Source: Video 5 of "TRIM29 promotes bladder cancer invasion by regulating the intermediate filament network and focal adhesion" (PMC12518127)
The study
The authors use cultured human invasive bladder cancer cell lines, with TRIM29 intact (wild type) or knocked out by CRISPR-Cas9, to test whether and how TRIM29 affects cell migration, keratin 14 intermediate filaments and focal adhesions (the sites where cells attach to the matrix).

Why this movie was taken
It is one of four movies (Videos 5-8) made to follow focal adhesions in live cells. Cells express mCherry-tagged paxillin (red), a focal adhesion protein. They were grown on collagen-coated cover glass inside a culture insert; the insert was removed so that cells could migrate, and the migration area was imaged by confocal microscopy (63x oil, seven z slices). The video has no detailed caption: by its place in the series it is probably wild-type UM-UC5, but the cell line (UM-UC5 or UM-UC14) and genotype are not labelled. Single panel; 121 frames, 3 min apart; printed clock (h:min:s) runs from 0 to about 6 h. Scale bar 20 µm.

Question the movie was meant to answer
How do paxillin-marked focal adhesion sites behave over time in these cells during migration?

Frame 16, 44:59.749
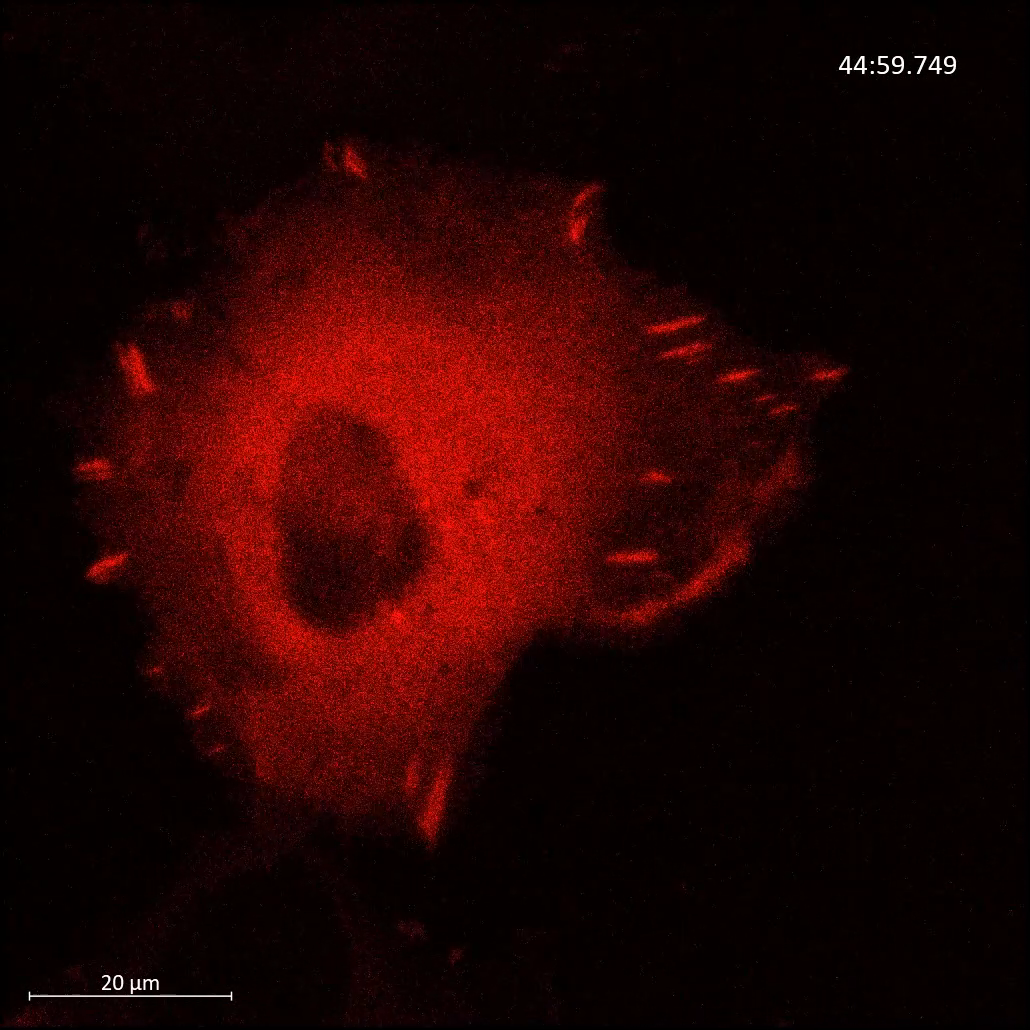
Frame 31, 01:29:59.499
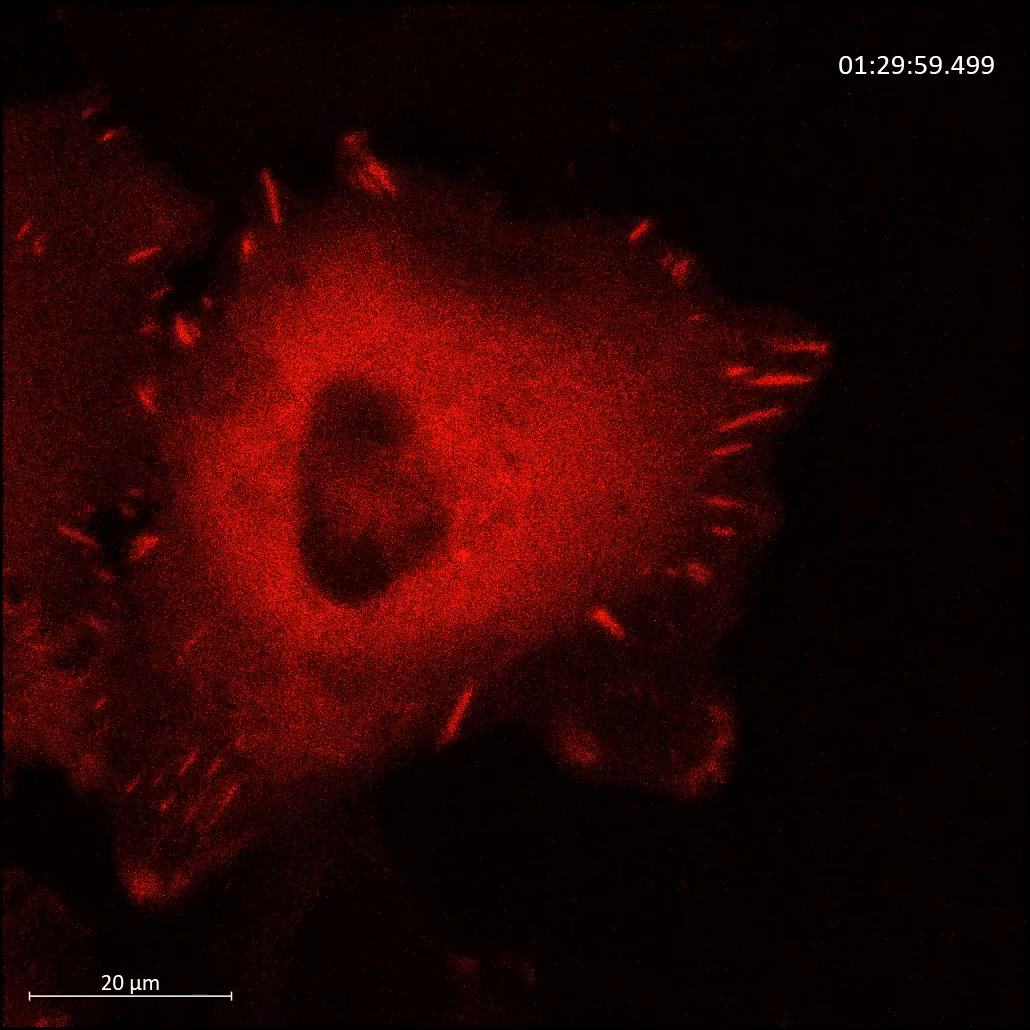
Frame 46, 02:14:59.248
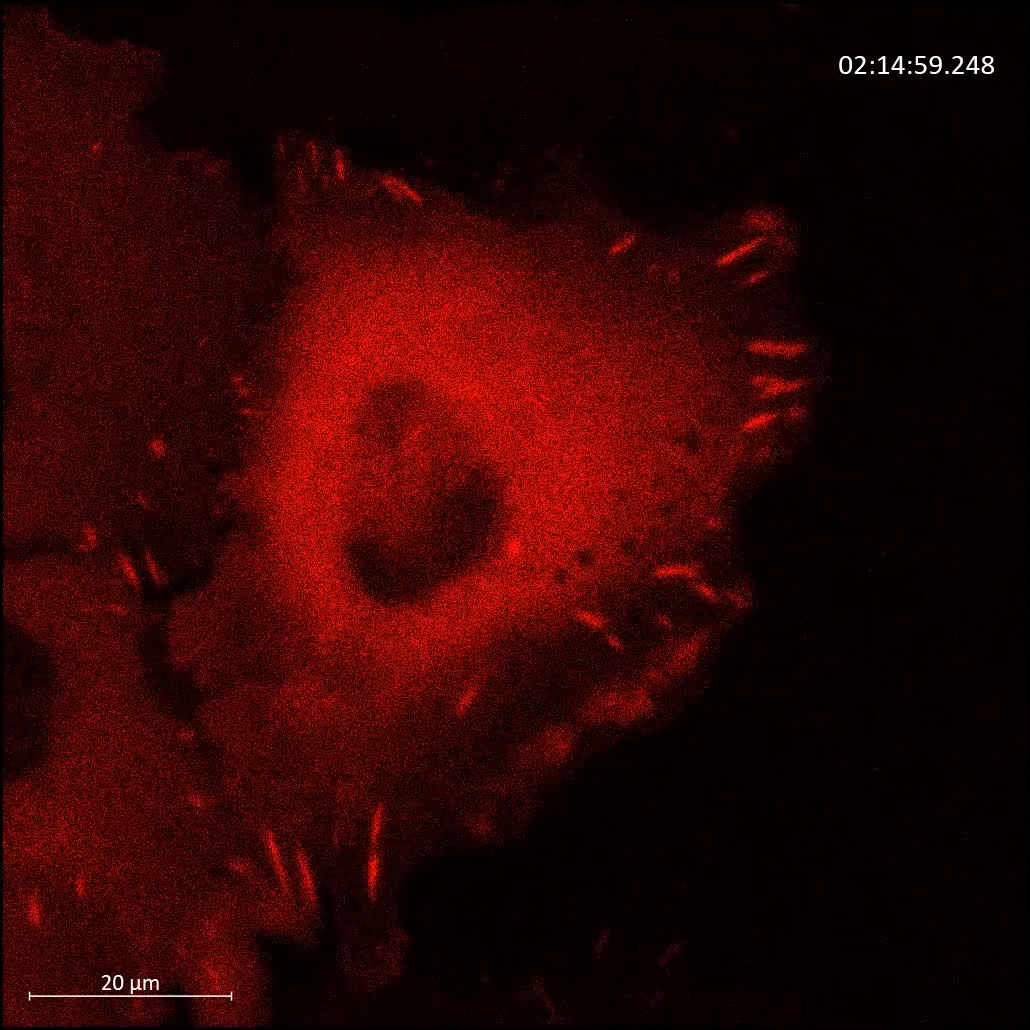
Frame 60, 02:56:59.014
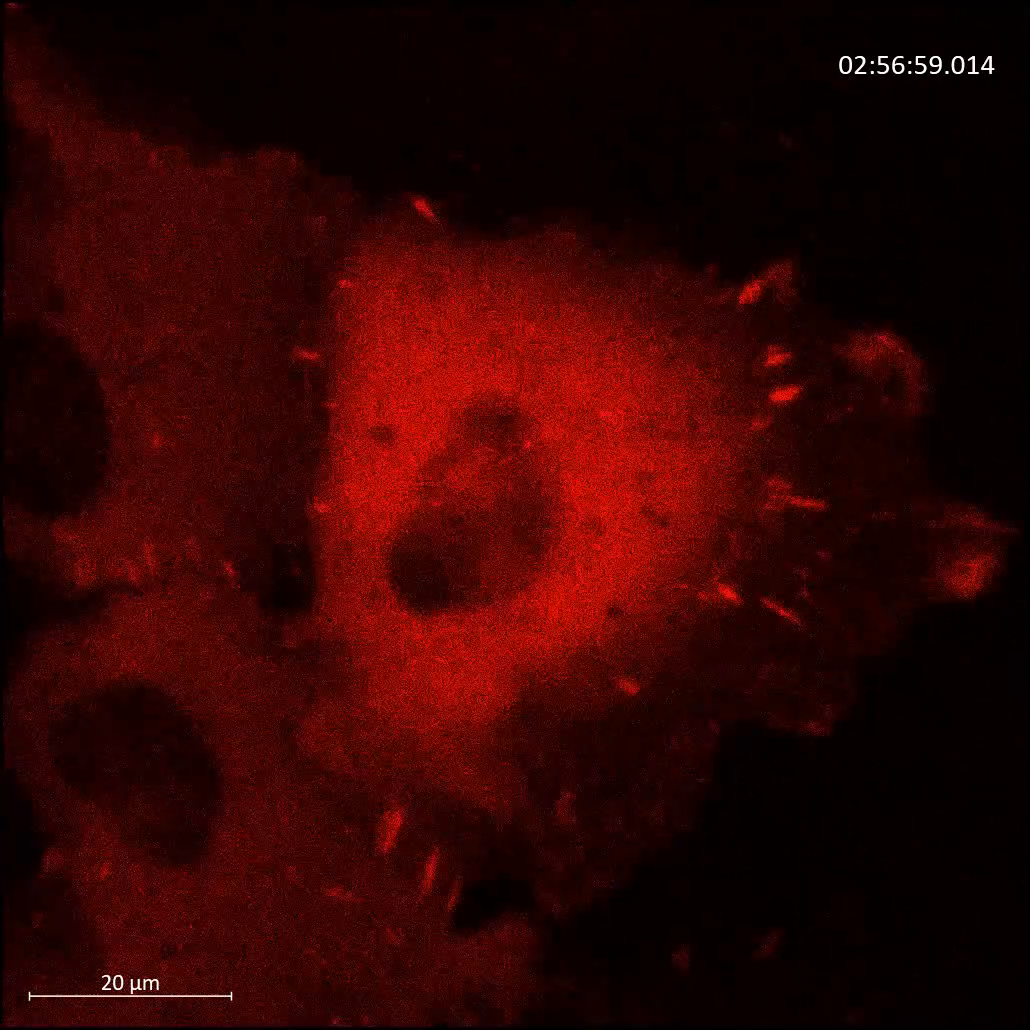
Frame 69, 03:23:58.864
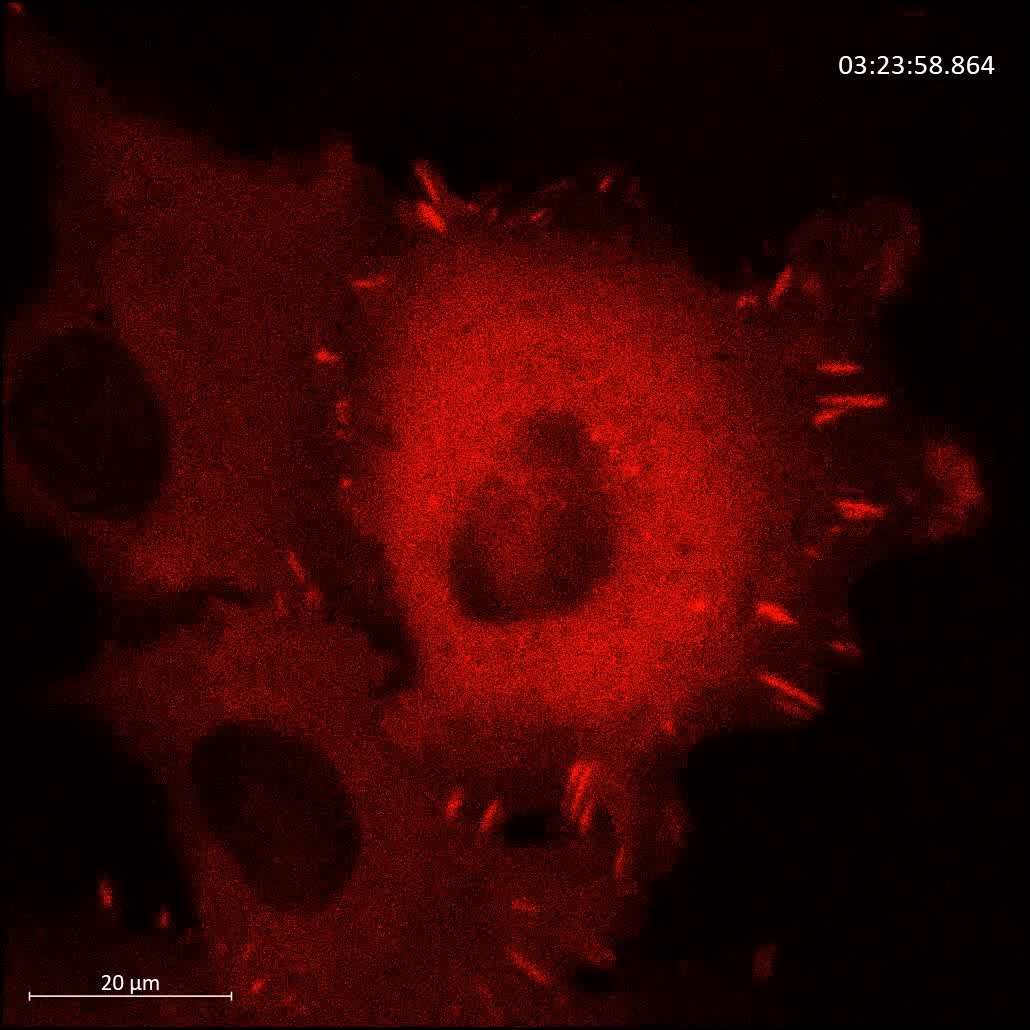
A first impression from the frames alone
Protrusion seems to travel sideways, repeatedly from front to flank. The notes treat the lobes as separate trials. In order, they look like successive positions of one moving zone. A front lobe (about 39 min) is followed by a bright paxillin arc beside it (45 min), then a flank lamella (51 min), which reaches its extreme near 1 h. The pattern returns with the front lobe near 2 h 03 min, a flank arc at 2 h 12 min and a flank lamella at 2 h 24 min. It may return a third time between 2 h 33 min and 2 h 57 min. The sense is the same each time. Lateral actin/Rac waves are known in other cells, so an excitable edge is a possible cause. A wave held up by adhesions would also explain why flank lobes collapse without maturing. The sheets sample only every 9-12 min, so independent lobes could mimic a wave.

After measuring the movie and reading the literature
Cell-edge protrusions sweep sideways, then change order
In one migrating bladder cancer cell the free edge pushes out and pulls back about every half hour; for the first hour and a half each bulge spreads from the front to the side, and after that the side pushes out before the front.

First, what could not be tested or came out against. There is one cell with seven timed events. No actin or Rac signal is present, so the cause is untested. The claim that protrusion always moves from front to flank is wrong for 4 of 7 events, and the companion Video 6 shows no such behaviour.

A leader cell at a free edge keeps extending thin lamellae and pulling them back. I traced its margin in all 121 frames and mapped edge velocity by angle and time. In the first hour and a half the sideways travel is real. In frames 13-22 one bright-rimmed lamella can be followed frame by frame from front to flank, its peak velocity crossing 64 degrees in about 4.6 frames, roughly 3 um/min along the edge. The cycles before and after it, 3 of 3 early events, run the same way, and none of 2000 direction-neutral surrogates was as biased.

Then the order changes. In 4 of 4 events from frame 31 to 60 the flank starts first. The cycle the first reader cited as a repeat begins as a flank arc at frames 44-45, with a separate front arc at frame 47. An analysis without hand-set windows gives one sign change, at frames 35-36, and protrusions and retractions both show it; a surrogate test that scans the split point gives p 0.001. Event signs survive changes of threshold and centre, and a simulated lobe pulsing in place gives no slant.

The late half is weaker. Its direction index is not significant (p 0.06) and depends on the chosen centre. Within the front and within the flank the lags are close to zero, and an adhesion cluster divides the lobes. Two lobes with a time offset explain it about as well as a reversed wave.

The margin is roughly periodic, about 27-30 min over six cycles. Video 8 has one sweep of newly gained area round the edge; Video 7 is not testable. Genotypes are unlabelled, so nothing follows about TRIM29.

The source paper uses these movies only for adhesion turnover. Lateral travel in different directions and epithelial lamellipodial cycles of 10-12 min are reviewed in PMC3914813. This is a slower example of a known behaviour. Follower contact came about a cycle before the change, so a link is possible but weak.

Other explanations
1. Separate lobes with a time offset: not the case in frames 13-22 (arc followed), but fits the late half about as well as a wave (within-sector lags near zero); 50% there, 15% early. 2. One fixed front-to-flank wave (first reader): contradicted by 4 of 7 events; under 5%. 3. Measurement artefact (centre, drift, threshold): event signs survive, standing-lobe control flat; 3% for the early half, somewhat higher for the late index, which is centre-sensitive. 4. Follower contact changes the order: follower area rises and outlines merge at frames 25-28, but the window-free flip is at frame 35-36, 20-30 min later, about a full cycle, and the frames 22-31 event still ran front to flank; so timing is loose and the causal test cannot be run; about 8%.

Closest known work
Nearest: PMC3914813 (passages opened). It reviews lateral waves around spreading cells, bulges travelling laterally in different directions in many cell types, a lamellipodium travelling round a Drosophila cell, and whole-lamellipodium cycles of about 10-12 min in epithelial cells, with an excitable actin model. Same: sideways travel, no fixed direction, repeated protrusion and collapse. Left as new: only the case (one bladder cancer cell, about 27-30 min cycle) and a single ordered change from front-first to flank-first.
PMC3305346 (passages opened): Dictyostelium protrusions travel front to back on alternating sides; faster, amoeboid.
PMC6705860 (passages opened): microglia ruffles, about 6 s, called lateral waves.
PMC7380942 (passages opened): MDA-MB-231 Rac/Rho oscillations and front-to-rear GTPase waves.
Doebereiner 2006, Giannone 2004, Machacek & Danuser 2006 were seen only as cited in these papers.

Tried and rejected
Fixed front-to-flank sense: rejected. Artefact of centre, drift or threshold: rejected for event signs. A clean reversed wave in the late half: not supported within sectors. Tight timing with follower contact: weakened by the window-free date. Video 8 polar map: broken by overhangs, replaced by gained-area tracking. Rim-intensity map: dominated by adhesions. Frames after 66: front leaves the field, not used for direction. Literature: all ten searches used; no contact-timed change of wave direction found, which is not proof of absence.

